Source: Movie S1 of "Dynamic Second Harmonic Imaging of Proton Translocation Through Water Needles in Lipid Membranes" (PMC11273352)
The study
The authors use label-free wide-field SH microscopy, conductivity measurements and molecular simulations to study how protons cross free-standing artificial lipid bilayers. They compare a branched, saturated lipid mixture (DPhPC:DPhPS) with an unsaturated one (DOPC:DOPS).

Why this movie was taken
It follows a 70:30 mol % DPhPC:DPhPS membrane; no cells or dyes are present. Both sides start in 50 mM KCl with phosphate buffer, pH 7.3; HCl added at 10 min brings the bottom side to pH 4.1. Right: SH image, black (low) to white (high), 0-50 counts, converted to transmembrane potential, 0-190 mV. Coherent SH light reports oriented interfacial water and arises where the two leaflets differ. Left: a plot of average potential per domain against time (about 0-87 min); the grey bar marks HCl addition and the moving black bar the current time. Each image is probably an average of twenty 1 s exposures (not certain). Scale bar 20 µm.

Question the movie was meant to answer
Does the SH signal change when one side of this membrane is acidified, and how is it distributed over space and time?

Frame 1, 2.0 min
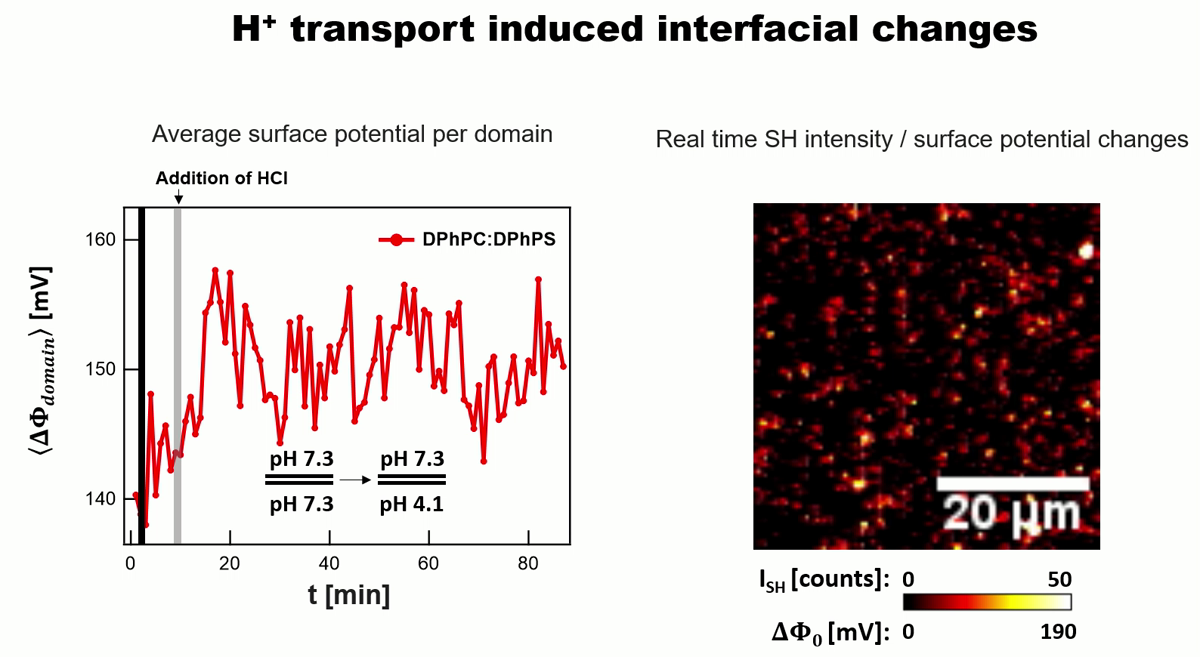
The system is a free-standing lipid bilayer, two leaflets a few nanometres thick with water on both sides and no proteins to carry ions. DPhPC is zwitterionic, while DPhPS carries net negative charge at pH 7.3, so its headgroups attract cations and orient nearby water. The branched, saturated tails form a hydrophobic barrier to ions, although in other work protons cross lipid bilayers far more readily than K⁺ or similar ions. If the leaflets match, their oppositely oriented water layers cancel in SH; signal marks places where the two sides differ. Acidifying one side will test whether protons titrating PS headgroups, or crossing the membrane, upset this balance, and whether they do so evenly or locally.

At 2 min, before HCl, the membrane is chemically symmetric in bulk but not locally balanced. Most of it is near zero, with scattered patches of roughly a micrometre or so carrying net oriented water, probably from transient differences in PS, counterions or hydration between leaflets; shot noise at these low counts may add some specks. The domain average is about 140 mV, which describes the patches, not the whole membrane. One saturated spot may be a lipid aggregate or defect; later frames can test whether it persists.

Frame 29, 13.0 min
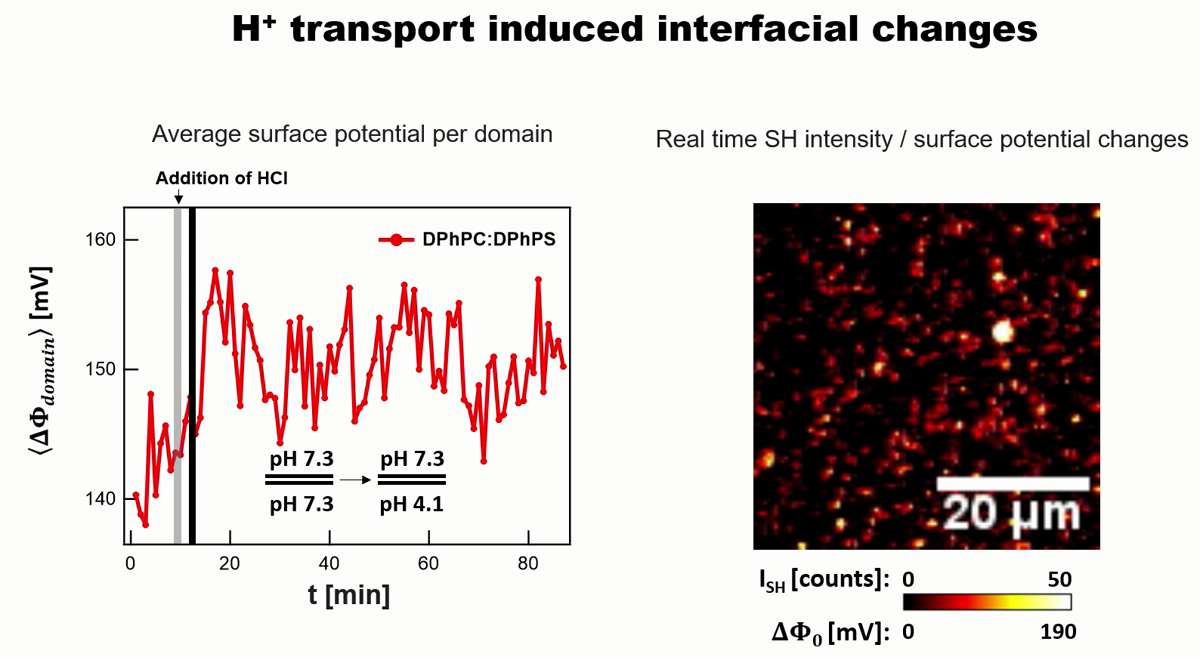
Two to three minutes after HCl went in, the membrane shows no clear response to the acid. The domain average is about 145-148 mV, at the top of the 138-148 mV it covered before the addition, and strong local asymmetry (signal above 10 of 50 counts) covers about 5-7% of the bilayer, as it did before. Protons reaching the lower leaflet should neutralise much of its PS, since in other work the PS carboxylate has a pKa of about 4.4-5.5 [PMC9775051], and so weaken water orientation on that side only. Incomplete mixing or diffusion through the unstirred layer may be delaying the acid, or the change may still be too small to detect.

The patches share almost no pattern with those 25 s later, before or after HCl, so the fluid bilayer holds no fixed domains on this timescale. The saturated spot at 2.0 min is no fixed defect: the views from 3.2 to 4.7 min lack it, and its return at 5.1 min is the same image shown twice. Others appear at 9.1 and 9.8 min, and a larger one, 2.4 µm across, at 13.0 min. Since some precede HCl, they do not require acid; they are probably passing lipid aggregates or brief, strong local asymmetries.

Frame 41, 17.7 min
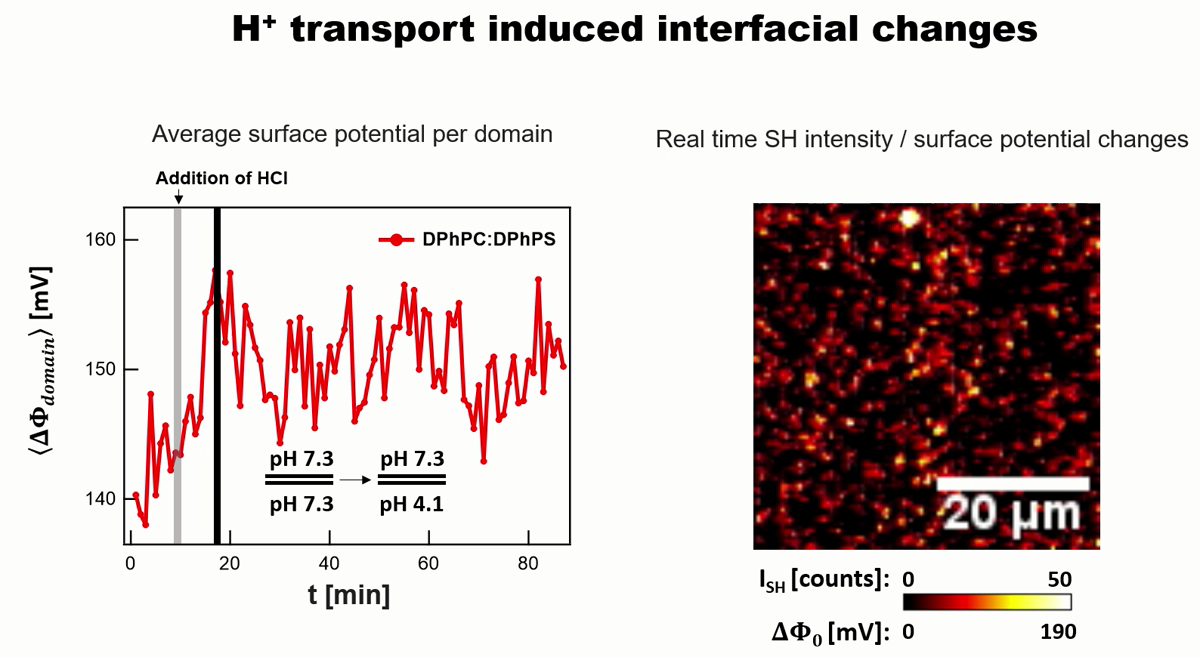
The membrane now responds to the acid: between about 14 and 17 min the domain average climbs from roughly 146 to 158 mV, above its whole pre-HCl range. The 4-5 min lag fits acid mixing and diffusing to the lower leaflet, where protons probably neutralise some PS and loosen its oriented water while the upper leaflet stays charged, so the two water layers cancel less well. Protons entering or crossing the bilayer could add to this imbalance, but SH alone cannot separate transport from one-sided titration.

The response spreads over the whole field. From about 13.5 min patches of oriented water multiply: strong signal covers about 13% of the bilayer at 17.7 min against 5-6% before HCl, the average signal rises from about 3 to 4.7 counts, and every part of the field gains. The patches themselves hardly brighten, so more of the membrane is locally unbalanced at any moment. That is what widespread loss of lower-leaflet charge could look like; a faint even lift pushing weak fluctuations into view would look similar, as would stronger illumination. The saturated spot at 17.7 min is unlikely to drive the rise, since a similar one at 13 min accompanied a low average.

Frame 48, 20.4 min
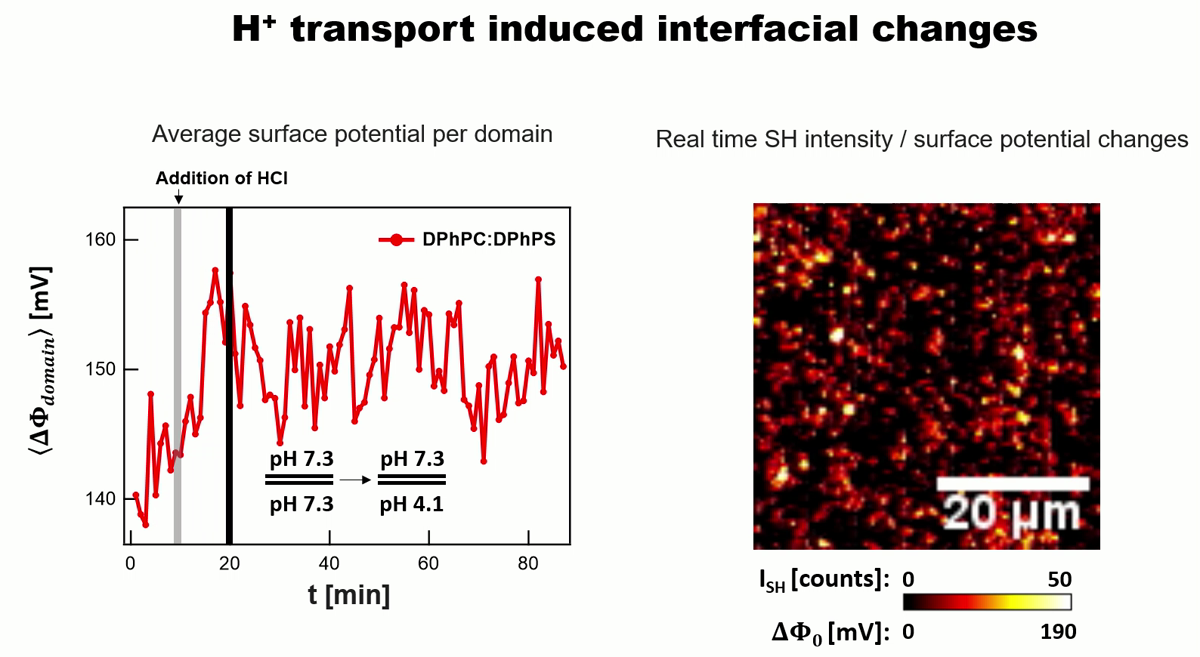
The acid response is still growing in the membrane even as the domain average wobbles. The average falls from about 158 to 152 mV near 19 min and returns to about 157 mV by 20 min, a swing no larger than those before HCl. Over the same minutes patches of oriented water keep multiplying, from about 13% of the bilayer at 17.7 min to about 16% at 20.4 min, the densest field so far and roughly three times the cover before HCl; every part of the membrane now gives at least one and a half times its earlier signal. Lower-leaflet PS is therefore probably still being neutralised as acid accumulates at the membrane, and the dip in the average looks like fluctuation.

The imbalance remains patchy and short-lived. Saturated spots 1-2 µm across appear at new sites, two or three together at 18.5 and 20.0 min, and most are gone 25 s later. That favours recurring local events or several passing lipid aggregates over one drifting aggregate. In other work on related membranes, water domains lose all memory between 0.6-1 s exposures [PMC9814626, PMC13507475], so an ordinary patch in a roughly 20 s average is probably the remainder of many brief fluctuations plus noise, with no lasting cluster behind it.

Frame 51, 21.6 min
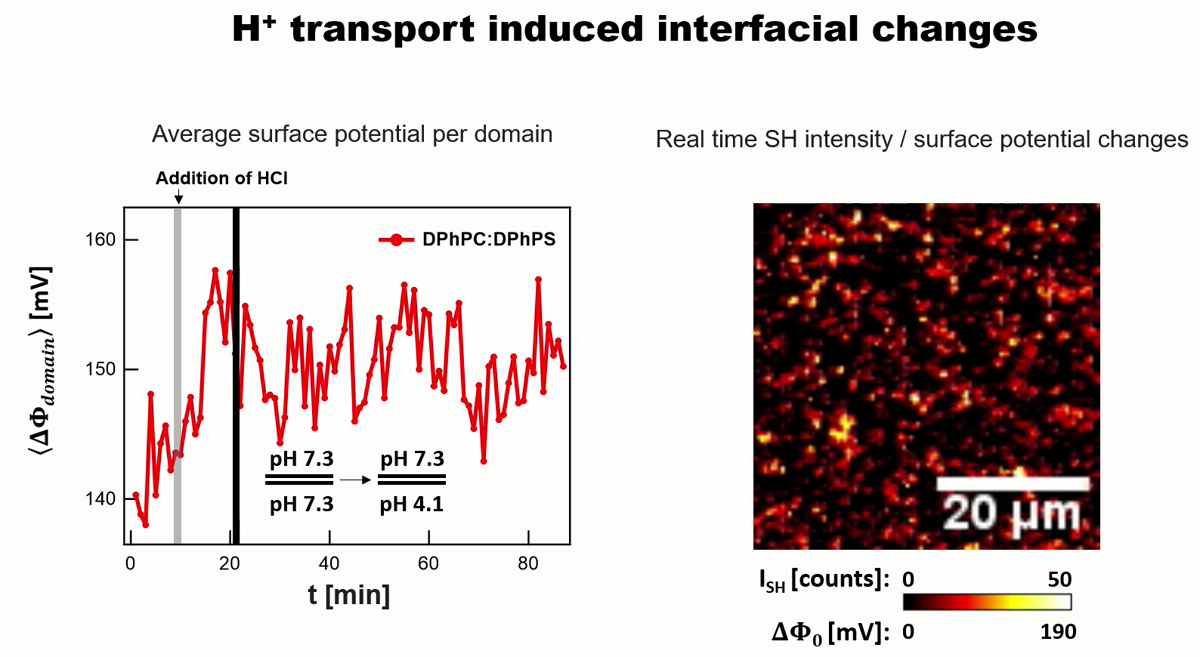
The domain average slips from about 157 mV at 20 min to about 151 mV at 21 min and is still falling, but the membrane keeps most of its acid-associated imbalance. Patches of oriented water thin from about 16% of the bilayer at 20.4 min to 11% at 21.2 min and cover 13% at 21.6 min, still about twice the 5-6% before HCl. So the fall in the average is not a return to the pre-acid state: widespread one-sided PS titration probably persists while the strength and number of local asymmetries fluctuate on top of it. Proton leakage is in any case unlikely to have drained the acidic bath this quickly.

The several saturated spots at 20.4 min largely disappear by 21.2 min. At 21.6 min a new cluster of oriented water, several micrometres across and about three times brighter than the field, stands out where signal was no higher than average 25 s before. It may be neighbouring leaflet asymmetries coinciding, or a looser lipid-proton cluster. One frame cannot show that protons cross there.

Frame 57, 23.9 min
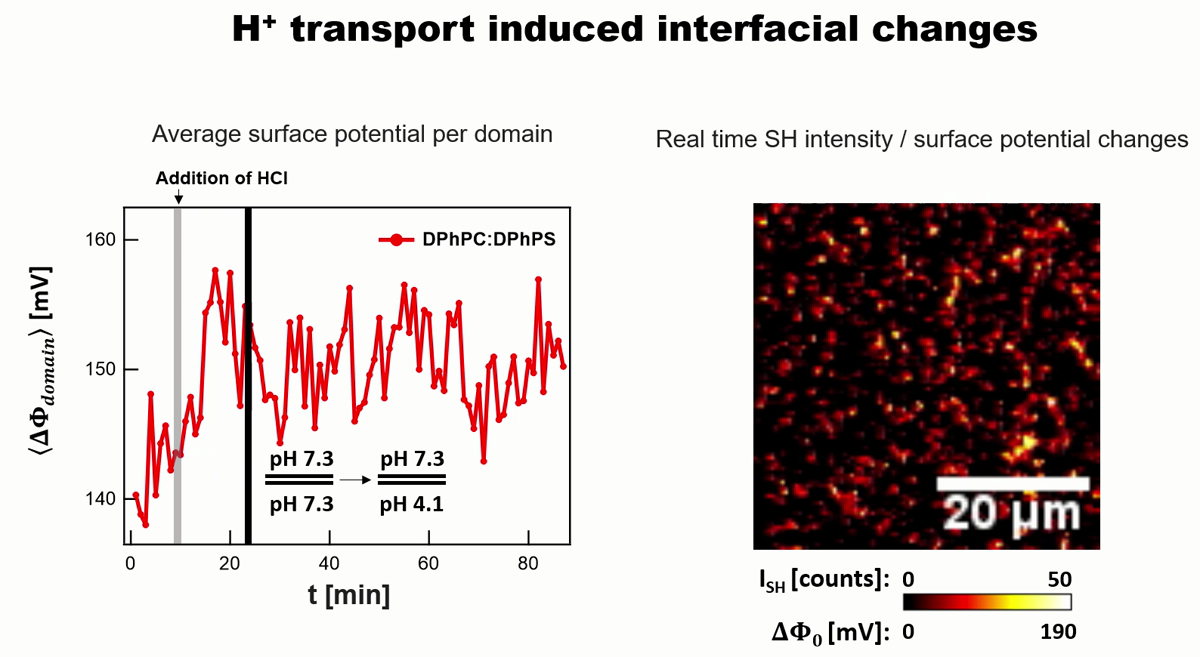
The domain average dips to about 147 mV at 22 min and rebounds to 155 mV at 23 min, but the membrane as a whole does not dip with it. Patches of oriented water cover 11-12% of the bilayer from 22.0 to 23.5 min, about twice the level before HCl, and thin to 8% only at 23.9 min. Either the plotted average and the images are offset by a minute or so, or single swings are mostly measurement scatter; in both cases the one-sided charge loss that probably underlies the raised level persists.

The brightest spots do not set the average: saturated spots about 2 µm across appear at 22.0 and 22.4 min, around the low, while the membrane is finely patchy near the 23 min high.

The 21.6 min cluster is gone at 22.0 min, yet signal is high there again at 22.4 min. Another region, several micrometres across, lights up from 22.4 min and stays two to four times brighter than the field in every view to 23.9 min, well beyond ordinary patches. Individual asymmetries there are too brief to last, so something probably renews them, such as lingering PS or proton enrichment, a trapped aggregate or a local membrane irregularity.

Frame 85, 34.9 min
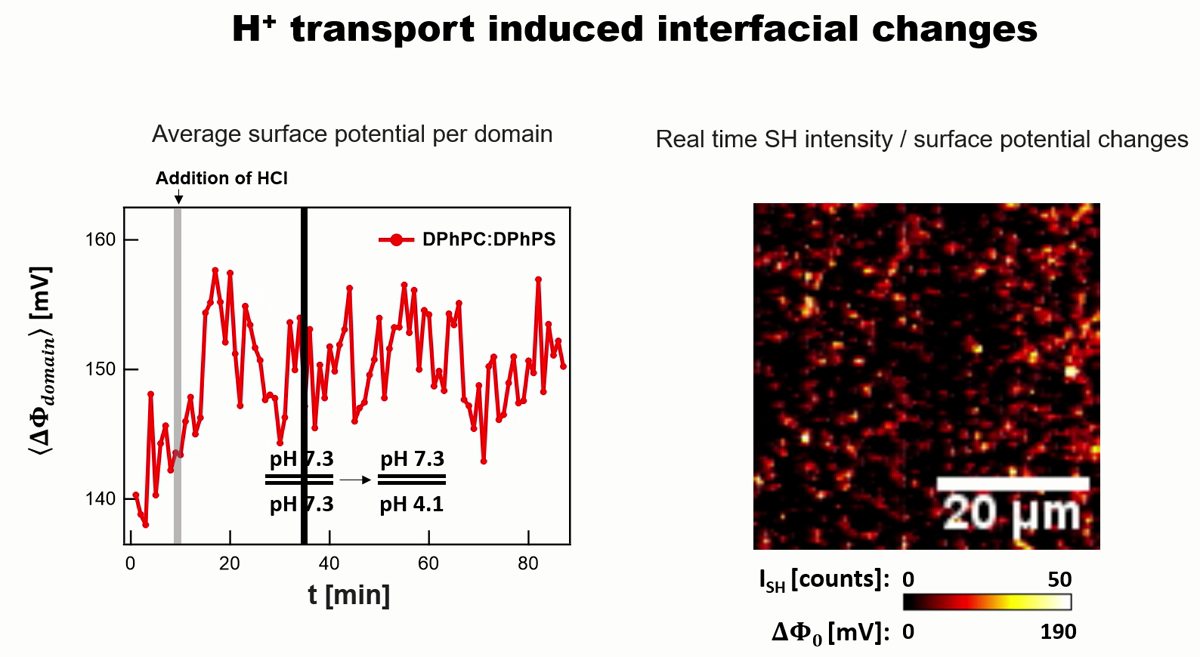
The bilayer's imbalance sags and then recovers. The domain average falls over about 7 min from 155 mV at 23 min to 144 mV at 30 min, then jumps from about 146 to 154 mV between 31 and 32 min and zigzags between about 150 and 154 mV to 34 min. The membrane follows a minute or two later: patches of oriented water cover 13-14% of the bilayer at 24.7-27.1 min, only about 7% at 31.0-32.9 min, close to the pre-HCl level, and 10-11% again by 34.1-34.9 min. Patch strength changes little, so the sag is mainly a loss of unbalanced areas. The slow fall alone could suggest protons equalising the two sides, but recovery without more acid argues against a spent gradient; focus or laser overlap drifting and returning could also contribute.

At 24.7 min a saturated mass 4-5 µm across appears beside a smaller spot and is gone 25 s later. Its size and sharp, brief appearance fit a large lipid aggregate passing through.

The region bright at 23.9 min is still up to three times brighter than the field at 29.0-29.4 min and falls to average by 31.0 min, so it stayed favoured for about 8 min, though intermittently. Activity favours that side of the membrane again at 34.9 min; membrane tilt or uneven illumination could contribute.

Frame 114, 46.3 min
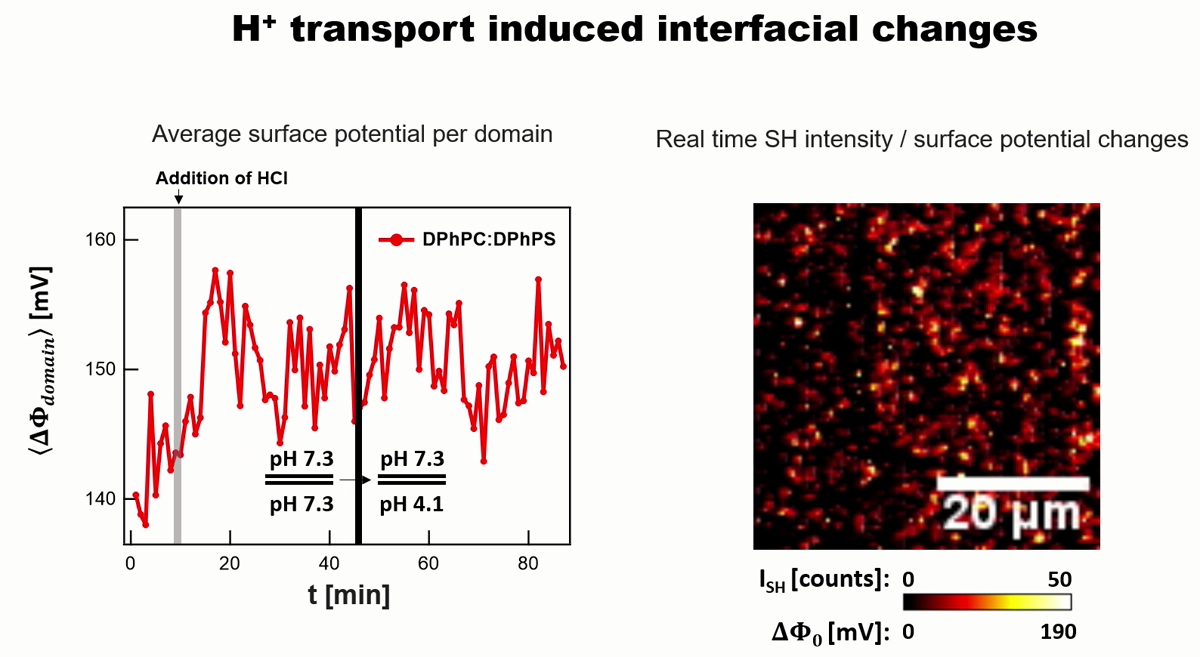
The acidified bilayer keeps a modestly raised imbalance about 36 min after HCl, with no steady decay. The domain average zigzags between about 154 and 145 mV from 34 to 37 min, climbs unevenly to 156 mV by 44 min, then falls to about 146 mV within a minute. The membrane shows the slower part of this: patches of oriented water cover about 10% of the bilayer near 37-41 min and 11-13% at 42-44 min, then 8-9% at 45.1-45.5 min, before crowding again at 46.3 min. A similar 10 mV jump preceded HCl, so single swings say little; the acid-associated change is the sustained level, near 150 rather than 142 mV, with about twice the former patch cover.

Local asymmetries still form and disperse. A cluster of oriented water a few micrometres across is five times brighter than the field at 44.3 min, near the peak, and back to ordinary levels 25 s later. It may be a brief proton- or PS-driven leaflet imbalance, but one coincidence cannot show that it raised the average. A saturated, slightly elongated spot about 2.5 µm long then appears at 45.5 min, when the field is sparse, and is probably a passing aggregate. Activity is more central at 42.3 min, so the side bias is not constant, although that side is bright again at 38.8 and 46.3 min.

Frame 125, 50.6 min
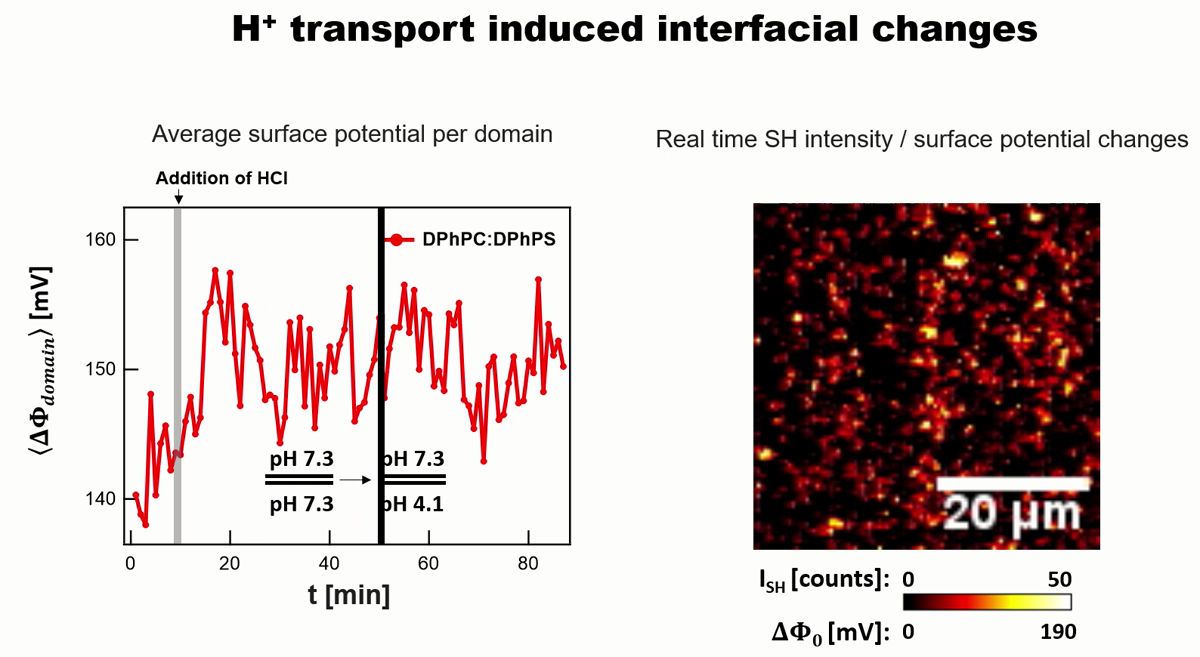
The acidified bilayer rebuilds its imbalance gradually: the domain average climbs from about 147 mV at 46 min to 154 mV at 50 min, then falls towards 148 mV by 51 min. Patches of oriented water stay between 8 and 12% of the bilayer, with the fullest field at 50.6 min. This is ordinary post-HCl fluctuation about 40 min after acid, with no clear new proton-driven step.

One region several micrometres across, near one side of the membrane, keeps recurring. It is about 2.6 times brighter than the field at 46.3-46.7 min, ordinary at 47.0, a loose cluster of oriented water at 47.8, compact and partly saturated at 48.2, when it is nearly five times brighter, and still two to three times brighter at 49.0-49.4 min. Such sustained activity is greater than any chance run of patches should give. Fixed uneven illumination fits poorly, because the site is much less bright just before this. In other work, separate water domains lose memory within a second [PMC13507475], so proton-PS clustering, a lingering aggregate or a local membrane irregularity may favour renewal there. The region fades to about twice the field by 49.8-50.2 min while the average still rises, so it does not set that average. At 50.6 min, patches gather more centrally.

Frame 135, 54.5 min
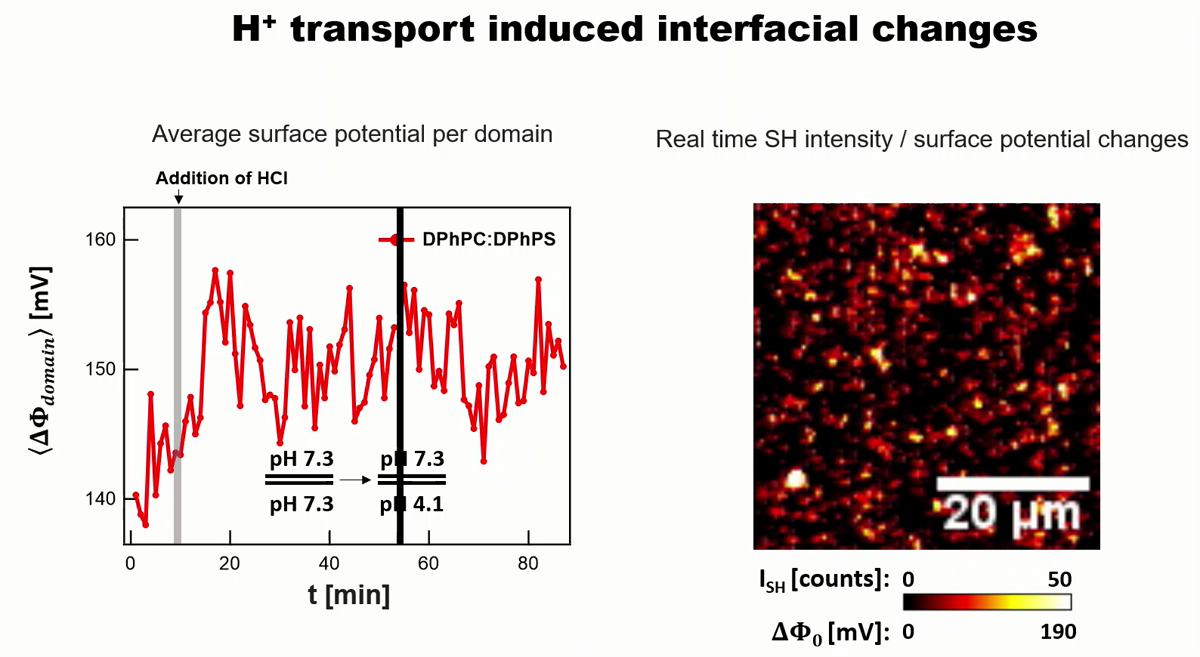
The acidified bilayer rebuilds its imbalance again: the domain average climbs from about 148 mV at 51 min to 153 mV by 53 min and stays there to 54 min, within the usual post-HCl range. Patches of oriented water spread with it, from about 9% of the bilayer at 51.0 min to 13% at 54.5 min, while their individual brightness hardly changes. More of the membrane is therefore unbalanced between leaflets, with no sign that each asymmetry strengthens; the pH gradient probably persists.

Two compact, saturated spots about 1.5-2 µm across appear at 51.7 min and are gone by 52.5 min. The average then rises without any comparable spot until another appears elsewhere at 54.5 min, so these rare events again do not set it. One of the pair lies within about 1 µm of a saturated spot seen at 49.4 min, which may be coincidence or a site that traps aggregates. Their rounded shape differs from the irregular patches, so passing lipid aggregates remain as plausible as proton-rich clusters.

The favoured site described at 50.6 min flashes once more at 51.4 min and no other multi-micrometre region keeps recurring. In other work, proton-conducting water wires are nanometre-sized and very brief; a patch could at most favour such crossings, not image one.

